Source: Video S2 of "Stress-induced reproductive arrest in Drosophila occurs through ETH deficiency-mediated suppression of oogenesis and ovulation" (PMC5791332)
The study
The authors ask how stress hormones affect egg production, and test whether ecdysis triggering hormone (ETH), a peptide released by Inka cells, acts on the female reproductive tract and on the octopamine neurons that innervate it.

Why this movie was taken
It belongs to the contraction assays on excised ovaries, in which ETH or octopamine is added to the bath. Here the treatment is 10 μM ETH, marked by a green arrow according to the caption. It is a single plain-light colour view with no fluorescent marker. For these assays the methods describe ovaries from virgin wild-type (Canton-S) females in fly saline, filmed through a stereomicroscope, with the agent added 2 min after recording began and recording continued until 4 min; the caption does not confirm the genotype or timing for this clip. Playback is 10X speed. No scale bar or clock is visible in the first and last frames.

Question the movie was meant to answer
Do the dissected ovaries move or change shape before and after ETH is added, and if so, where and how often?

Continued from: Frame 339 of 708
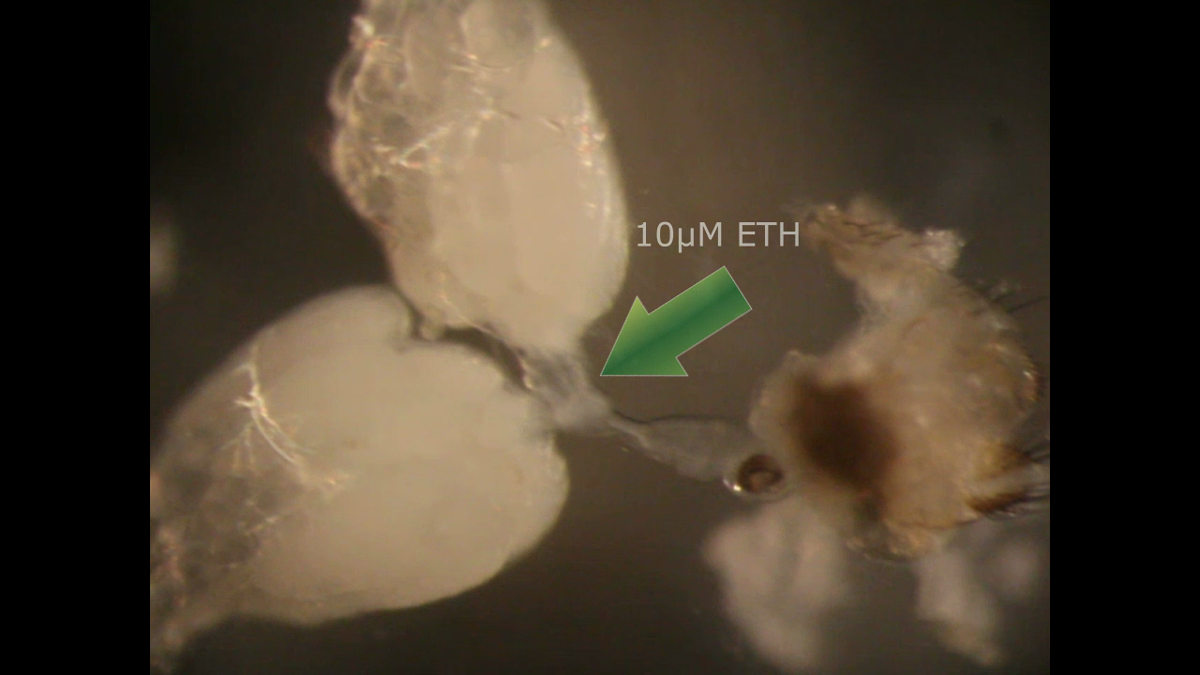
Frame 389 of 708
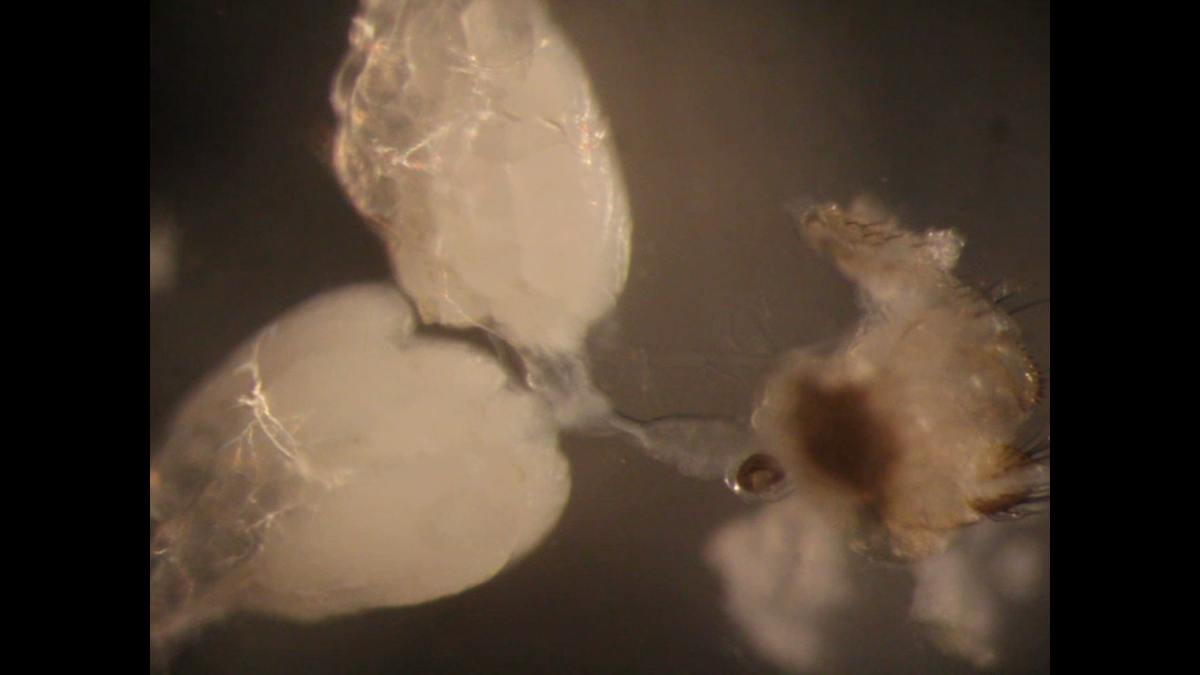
One ovary now contracts. About 4 s after the last jolt, if the clip spans 4 min, the ovary standing off the tract's long axis pulls in its translucent flank. The young follicles there move inward and toward the oviduct, while the tracheae over its center move the opposite way, so the ovary narrows by about 2% in under a second. It relaxes far more slowly, about halfway in 3 to 4 s. The loose tissue and the other ovary stay put, so this is local shortening of the peritoneal or ovariole sheath rather than another jolt. The oviduct and spermathecal capsule are tugged slightly upward with it, as tissue tied to a shortening ovary would be.

The ovary lying along the tract's axis gives no such squeeze, but fine tracheae over its younger end begin to shift slightly. The ripe follicles stay packed, the common oviduct remains slender and egg-free, and faint wisps drifting in the saline nearly stop.

Nothing like this happened in the baseline, so ETH is a candidate trigger, either directly or through octopamine released from the severed terminals. The jolts are another, since stretch could excite the muscle after a few seconds' delay.

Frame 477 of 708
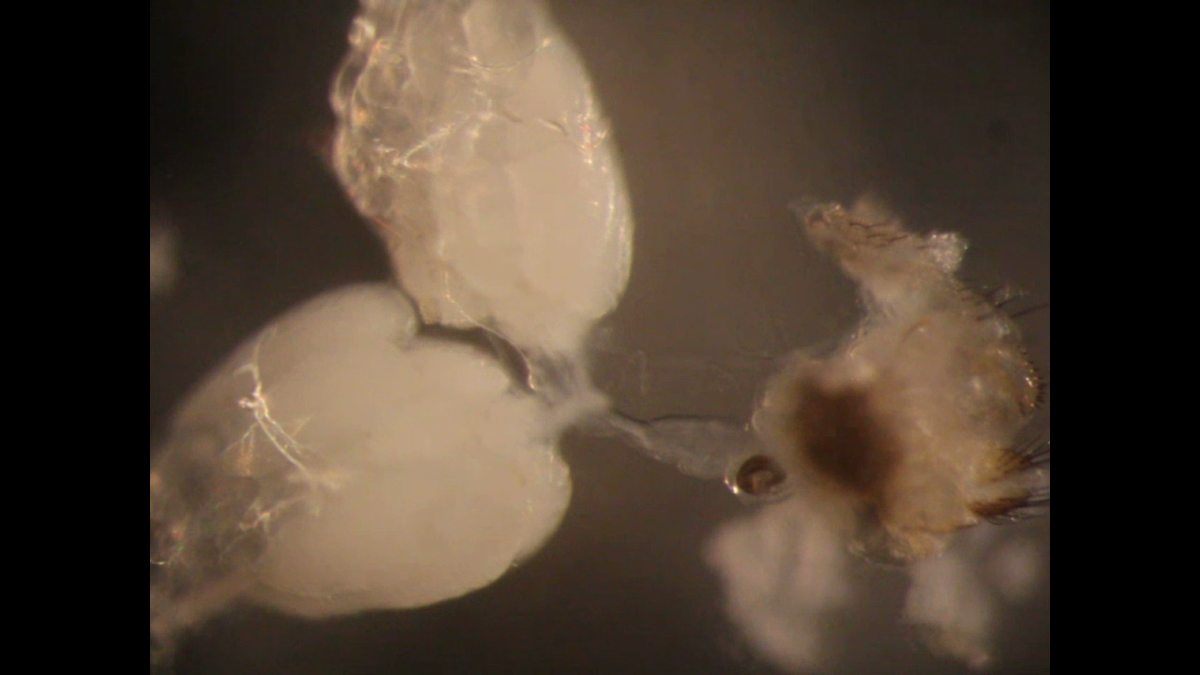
Both ovaries are now active, weakly and out of step. In the ovary lying along the tract's axis, the younger end and the tracheal trunk shift restlessly, with two clearer tugs about 5 s apart, roughly 25 s after the last jolt. In each, the trunk slides toward the oviduct and springs back, moving more than the ripe, oviduct-facing end, so the ovary shortens along its length; the oviduct junction, the base of the other ovary and the spermathecal capsule are pulled along. About 5 s later the other ovary twitches on its own: its translucent flank and central tracheae shift briefly and unequally, then recover, while its partner hardly takes part.

This reversible, unequal movement is muscle rather than drift or focus, and the irregular timing fits sheaths that each follow their own rhythm, as fly ovaries do in isolation (PMC1526757). Small, soft follicles probably move more because they resist less than yolk-filled eggs.

The squeezes are small. The ripe follicles stay packed and no egg enters the slender common oviduct. The activity continues long after the jolts, which makes a mechanical trigger less likely. ETH or a spontaneous bout could drive it.

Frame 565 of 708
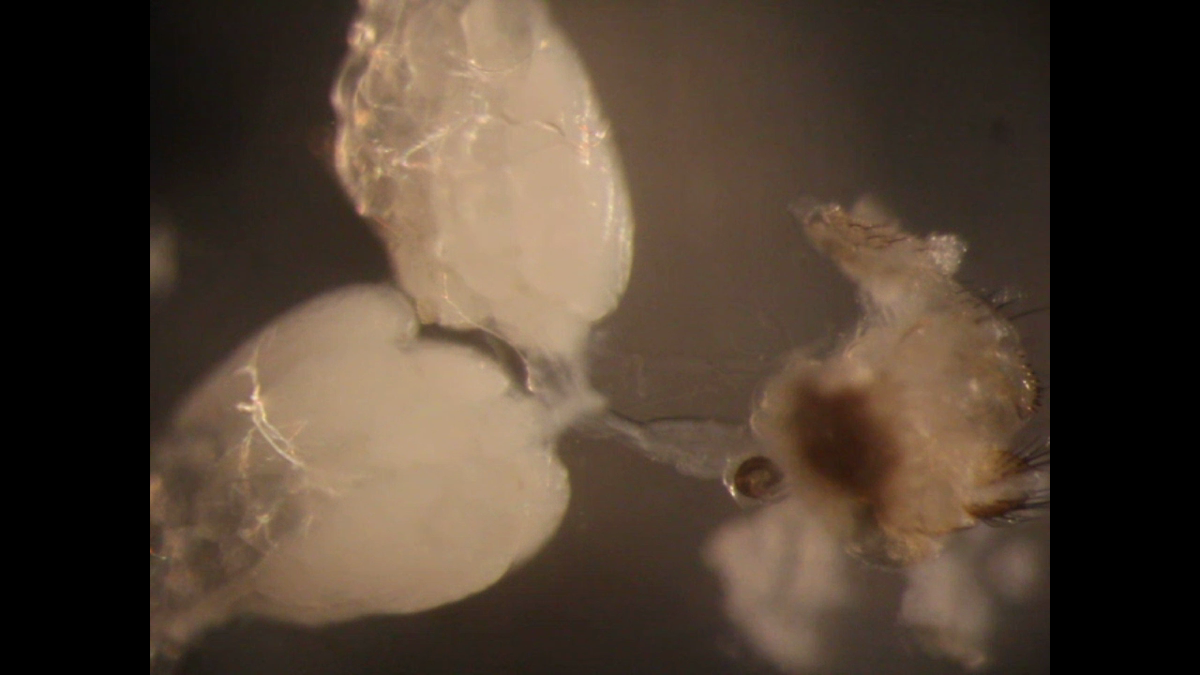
The ovary off the tract's axis squeezes hard again near the end of this interval, about 74 s after the last jolt if the clip spans 4 min. Its translucent flank is drawn inward and toward the oviduct, and its central tracheae are pulled the other way, narrowing it by about 2% in roughly a second. It half relaxes in about 2 s and keeps easing for several more. The loose tissue stays still, and the oviduct and spermathecal capsule are only nudged, so this is sheath contraction. A fast rise and slow fall, as in its first squeeze, fits a muscle twitch followed by elastic refilling.

The ovary along the axis keeps moving irregularly at its younger end, with several small tugs of the tracheal trunk in the half minute before, none timed to its partner's squeeze. Both sit in the same bath but fire separately, so each sheath seems to generate its own rhythm. The axis ovary's far margin also creeps slowly outward, perhaps through a change in tone or simple sagging.

The ripe follicles stay packed and the common oviduct is slender and egg-free, so even the stronger squeezes do not push an egg out. The spermathecal capsule, still for most of a minute, is again turning slowly.

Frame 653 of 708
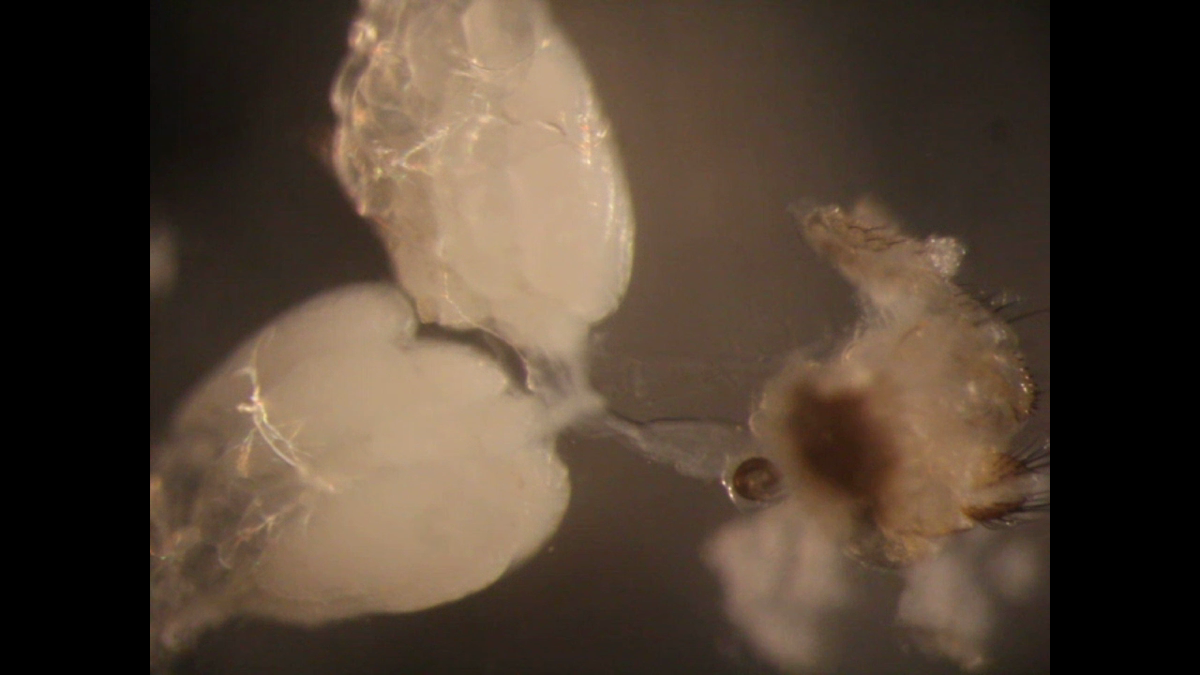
Contractions are growing more frequent, and both ovaries take part. The ovary along the tract's axis now contracts in distinct episodes about 9 s apart, three in this interval if the clip spans 4 min. Each time, the tracheal trunk and the translucent younger end slide toward the oviduct and return over a few seconds, while the ripe, oviduct-facing end moves less. The other ovary gives its own strong squeeze between the first two, narrowing by about 2% in under a second and half relaxing within about 2 s, and then contracts together with its partner in the third. That shared one also tugs the oviduct junction, so the two may be coupled mechanically or excited together.

The fine tracheae over the younger follicles change arrangement because the tissue beneath them is being pulled and released; the reversals rule out settling, and movement confined to the tract rules out another jolt.

The ripe follicles stay packed and the common oviduct remains slender and egg-free, so the force is not yet enough, or the exit not yet open enough, for ovulation. The change from a silent baseline to regular activity in both ovaries is what ETH would be expected to do if it recruits the sheaths, but one preparation cannot exclude a spontaneous bout.

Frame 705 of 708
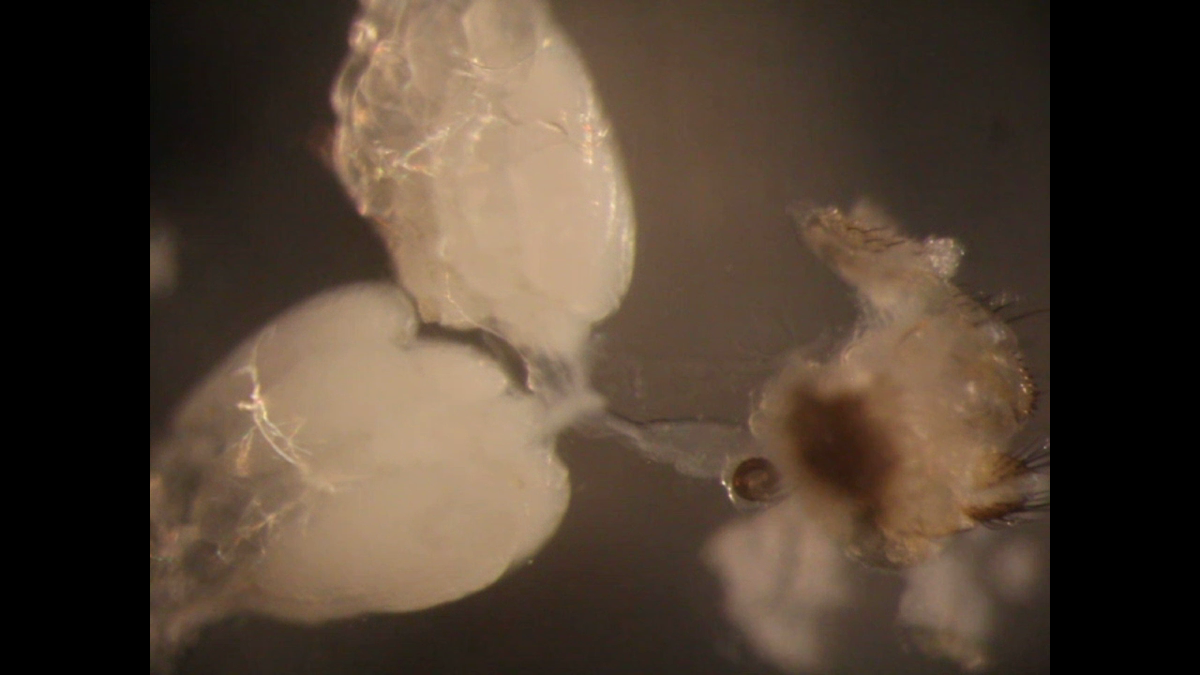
Both ovaries are still contracting as the clip ends. The ovary off the tract's axis shortens alone first, its flank moving inward while its base moves toward the oviduct; two more episodes then move both ovaries, the clearer deformation being in the one along the axis, where the trunk and younger end now shift together away from the other ovary and partly return. The three come about 6 s apart if the clip spans 4 min, a rate within reach of the 5.7 per minute reported for the peritoneal sheath of isolated ovaries (PMC1526757), so these look like ordinary myogenic squeezes that have been switched on or strengthened.

Each one is small, a few percent of an ovary's width at most, and reverses in seconds. The ripe follicles hold their places, the common oviduct remains slender and egg-free, and the terminalia and spermathecal capsule barely move.

About 2 min have passed since the last jolt. In this preparation activity after ETH is repeated and bilateral, but it does not expel an egg. Without a saline-only control, and with nothing here that reports octopamine release, the route from ETH to the muscle remains a guess.

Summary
The excised tract keeps its muscle but has lost central drive. A peritoneal sheath around each ovary and a muscle sheath around each ovariole can squeeze follicles toward the oviducts; in earlier work, octopamine strengthens ovary contraction and is thought to relax the oviduct (PMC1526757). Times assume the clip spans 4 min. During baseline (frames 1–297, 0–100 s), neither ovary contracted. The lower tract twitched four times in the first 15 s, then went quiet while the spermathecal capsule turned and the terminalia drifted. The ETH label appeared at about 100 s. Three passive jolts followed at frames 311–317, 331 and 337 (105–115 s), probably from fluid addition. About 4 s after the last one (frame 349), the ovary off the tract's axis squeezed, narrowing by about 2% in under a second and relaxing over several seconds. The ovary along the axis, the one with a single large tracheal trunk, became restless from about 130 s. Both then contracted repeatedly, mostly out of step, until the end. The ripe follicles stayed packed, and no egg entered the common oviduct.

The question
Yes. Before ETH, neither ovary contracts or changes shape in about 100 s; the only pulsed movement is in the oviduct, capsule and terminalia. After ETH, both ovaries contract. The off-axis ovary draws in its translucent flank, with clear events at frames 349, 441, 557, 603, 645 and 665 and weaker ones at 683 and 701: six to eight in 2 min. The axis ovary shifts almost continuously at its younger end, with about 12 distinct tugs (roughly 6 per minute), the strongest at 591, 617, 643, 683 and 701. Late episodes come about 6 to 9 s apart. The same measure finds none above threshold in either ovary before ETH. Movements are small and mainly shift the young follicles; no ovulation is seen. This is one preparation without a saline-only control, and isolated fly ovaries can contract spontaneously in bouts (PMC1526757), so the timing supports ETH as the cause but does not prove it.

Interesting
1. The two ovaries share a bath but contract mostly independently: the strong squeezes at 557 and 603 involve only one, the tugs at 591 and 617 mainly the other, and those at 645, 683 and 701 both. Each sheath probably has its own rhythm, with occasional coupling. Confidence is high on the timing and moderate on the cause. Image calcium in both sheaths, and separate the ovaries before adding ETH.

2. The first squeeze came only about 4 s after the last jolt and 13 s after the first. Either ETH acts quickly or stretch triggered it. In the companion octopamine clip, two jolts were followed by about 35 s of relative quiet before clear contraction bouts, which weakens stretch as a general trigger. Confidence is low to moderate. Apply saline pulses without ETH, then with ETH, and with octopamine receptors blocked.

3. The lower tract twitched early and stopped before ETH, and the spermathecal capsule, after turning in baseline and pausing, turned slowly again from about 150 s. Spermathecae rotate rhythmically in isolated tracts (PMC1526757), though much faster than this. Settling or a change in duct tone could explain it. Confidence is high that it turned and low on the cause. Compare calcium-free with normal saline, and image calcium in the duct and uterine muscle.

